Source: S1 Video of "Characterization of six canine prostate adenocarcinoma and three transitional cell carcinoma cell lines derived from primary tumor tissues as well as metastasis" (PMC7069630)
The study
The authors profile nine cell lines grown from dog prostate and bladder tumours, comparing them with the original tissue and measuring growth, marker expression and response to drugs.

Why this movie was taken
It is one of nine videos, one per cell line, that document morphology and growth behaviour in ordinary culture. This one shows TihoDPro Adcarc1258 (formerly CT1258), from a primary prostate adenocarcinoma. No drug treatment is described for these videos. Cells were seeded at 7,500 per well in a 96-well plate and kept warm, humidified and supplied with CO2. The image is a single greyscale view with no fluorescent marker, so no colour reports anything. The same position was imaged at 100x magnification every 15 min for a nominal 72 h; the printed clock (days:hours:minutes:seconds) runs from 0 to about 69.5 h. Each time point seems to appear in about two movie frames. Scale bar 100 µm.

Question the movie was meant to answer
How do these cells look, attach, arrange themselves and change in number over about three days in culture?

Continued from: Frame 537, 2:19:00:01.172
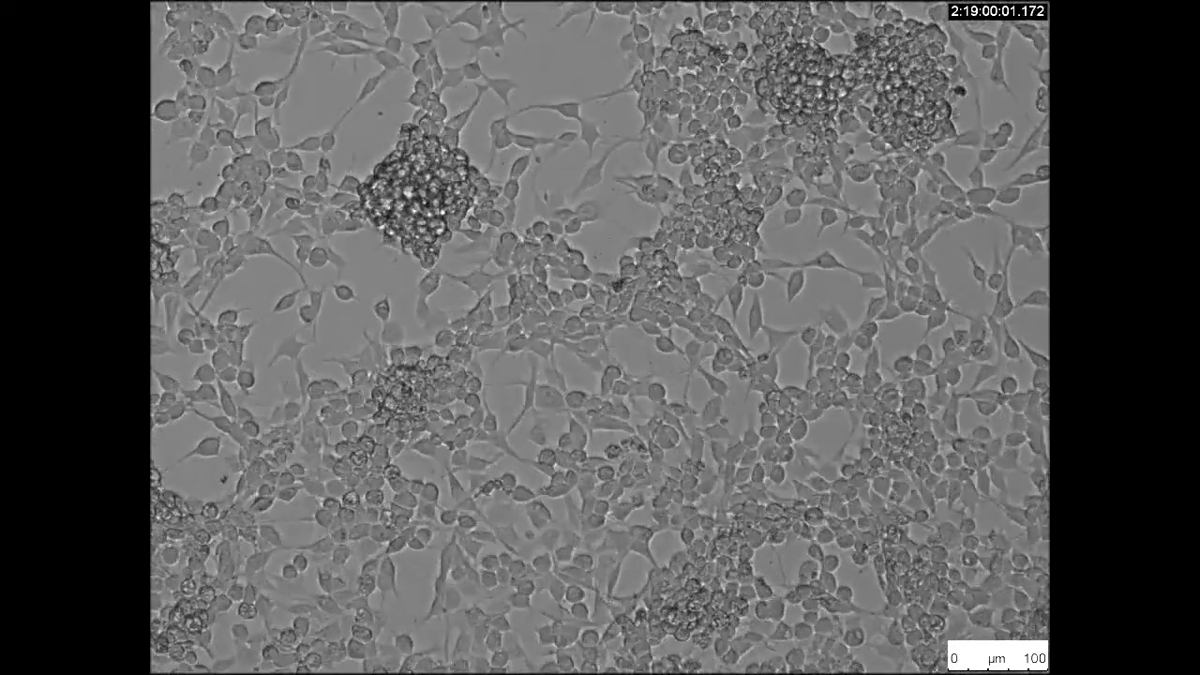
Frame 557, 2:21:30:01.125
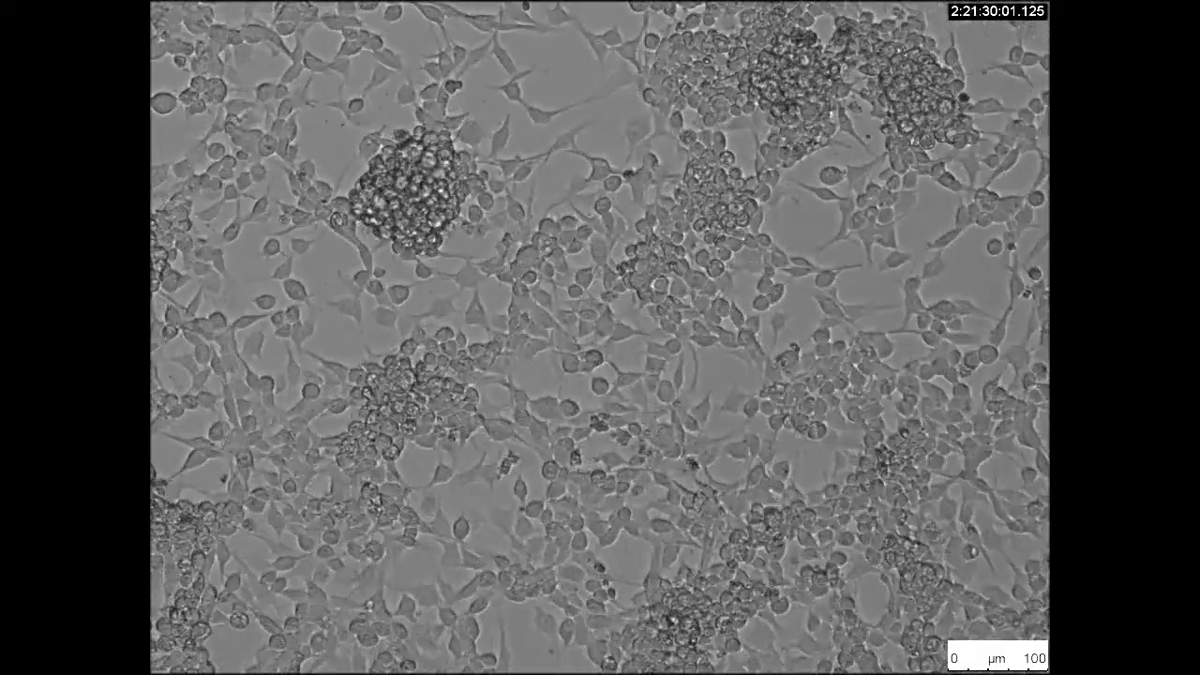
The carcinoma cells are still remodelling their network by pulling thin links apart. Below the upper-right masses, a broad cord narrows to almost single file by about 68.25 h, holds by slight contacts at 69 h and has parted by 69.5 h. Its upper cells gather into a small cluster while its lower end spreads separately, so the gaps on either side join. Traction from both ends probably overcame the few remaining cell-cell contacts, though cells could simply have crawled away.

The two upper-right bodies draw apart below, with spread cells between them, but still seem linked at the top. The spheroid loses its pointed corners and becomes rounder, fitting continued cortical tension.

Beside the right-hand gap, a cell appears to break into granular fragments from about 67.75 h, probably apoptosis; other granular groups persist without widespread loss.

Growth is not measurable over 2.5 h, but after nearly three days this line combines net proliferation with reversible spreading and clustering, and has not formed a uniform monolayer.

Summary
TihoDPro Adcarc1258 cells balance weak, renewable grip on plastic against cell-cell adhesion, actomyosin tension and proliferation; these molecular causes are inferred. At 0 h a sparse population sat as spheres, chains and clumps with a few spindles. Most cells flattened within 1–2 h and were largely rounded again by 6–9 h, so spreading was reversible; one large cell could be followed through both steps without dividing. By 14.5 h motile groups were merging, and by 32 h a much larger population formed a loose, branching network whose links repeatedly formed and failed. Division was visible throughout the first day, as lone spheres cleaved into two smaller daughters, and probably drove most of the increase. The network coarsened into layered cords by about 41 h. From 45 to 54 h the upper-left sheet contracted into a spheroid-like mass that persisted to the end, while smaller mounds loosened. Between 58 and 67 h cells among the aggregates spread into gaps, so compact masses and flattened cells coexisted at 69.5 h. Granular, probably dying cells remained a minority throughout.

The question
The movie answers partly. Morphology and arrangement are clear: the cells are a mixture of spheres, spindles and polygons, attach unevenly and reversibly, and progress from scattered groups (0 h) through shifting aggregates (14.5 h) and a branching network (32 h) to three-dimensional masses (58 h) with spread cells between them (69.5 h). They never form a uniform monolayer. Cell number clearly rises between 0 and 32 h across the whole field, and at least twenty lone cells visibly divide between 2.5 and 14.5 h, supporting net proliferation. Covered area grows from roughly a sixth of the field to a half by 32 h, then stalls near 58% from about 41 to 53 h as cells pile up, so final number and doubling time cannot be read from it. Divisions inside clumps are hidden, so field-wide division, death and migration rates are unresolved, and one field may not represent the well.

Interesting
1. Spreading and rounding alternate across many cells (spread 1–4.5 h, rounded 6–9 h, spread again by 67 h). In the companion movies Adcarc0846 and Adcarc1508 cells are already flat at the start and stay mostly flat at about 9 h, so the filming conditions alone do not force rounding and this line's adhesion is probably weaker. I am confident of the shape changes, not the cause. Compare replicate wells, fibronectin coating and fresh or conditioned medium, with integrin and focal-adhesion staining.

2. Only the largest masses stay compact, whereas smaller mounds loosen. Cohesion may need enough layers. The evidence is moderate, from few aggregates. Seed aggregates of defined size, block cadherins or myosin II, and use confocal imaging with viability dyes.

3. Some large cells look compartmented, including one or two at 14.5 h and the ring-like sphere near the top at 32 h. That sphere broke into granular bodies by about 44 h without dividing, whereas another large cell divided normally at 20.5 h, so large cells have different fates. Compartmented ones could be degenerating, vacuolating, multinucleated, overlapping or engulfing neighbours (entosis, typically triggered by loss of matrix adhesion and dependent on ROCK in human epithelial cells [PMC5505699]). Confidence is low. Mix two differently labelled populations, add DNA and lysosome dyes, and inhibit ROCK.

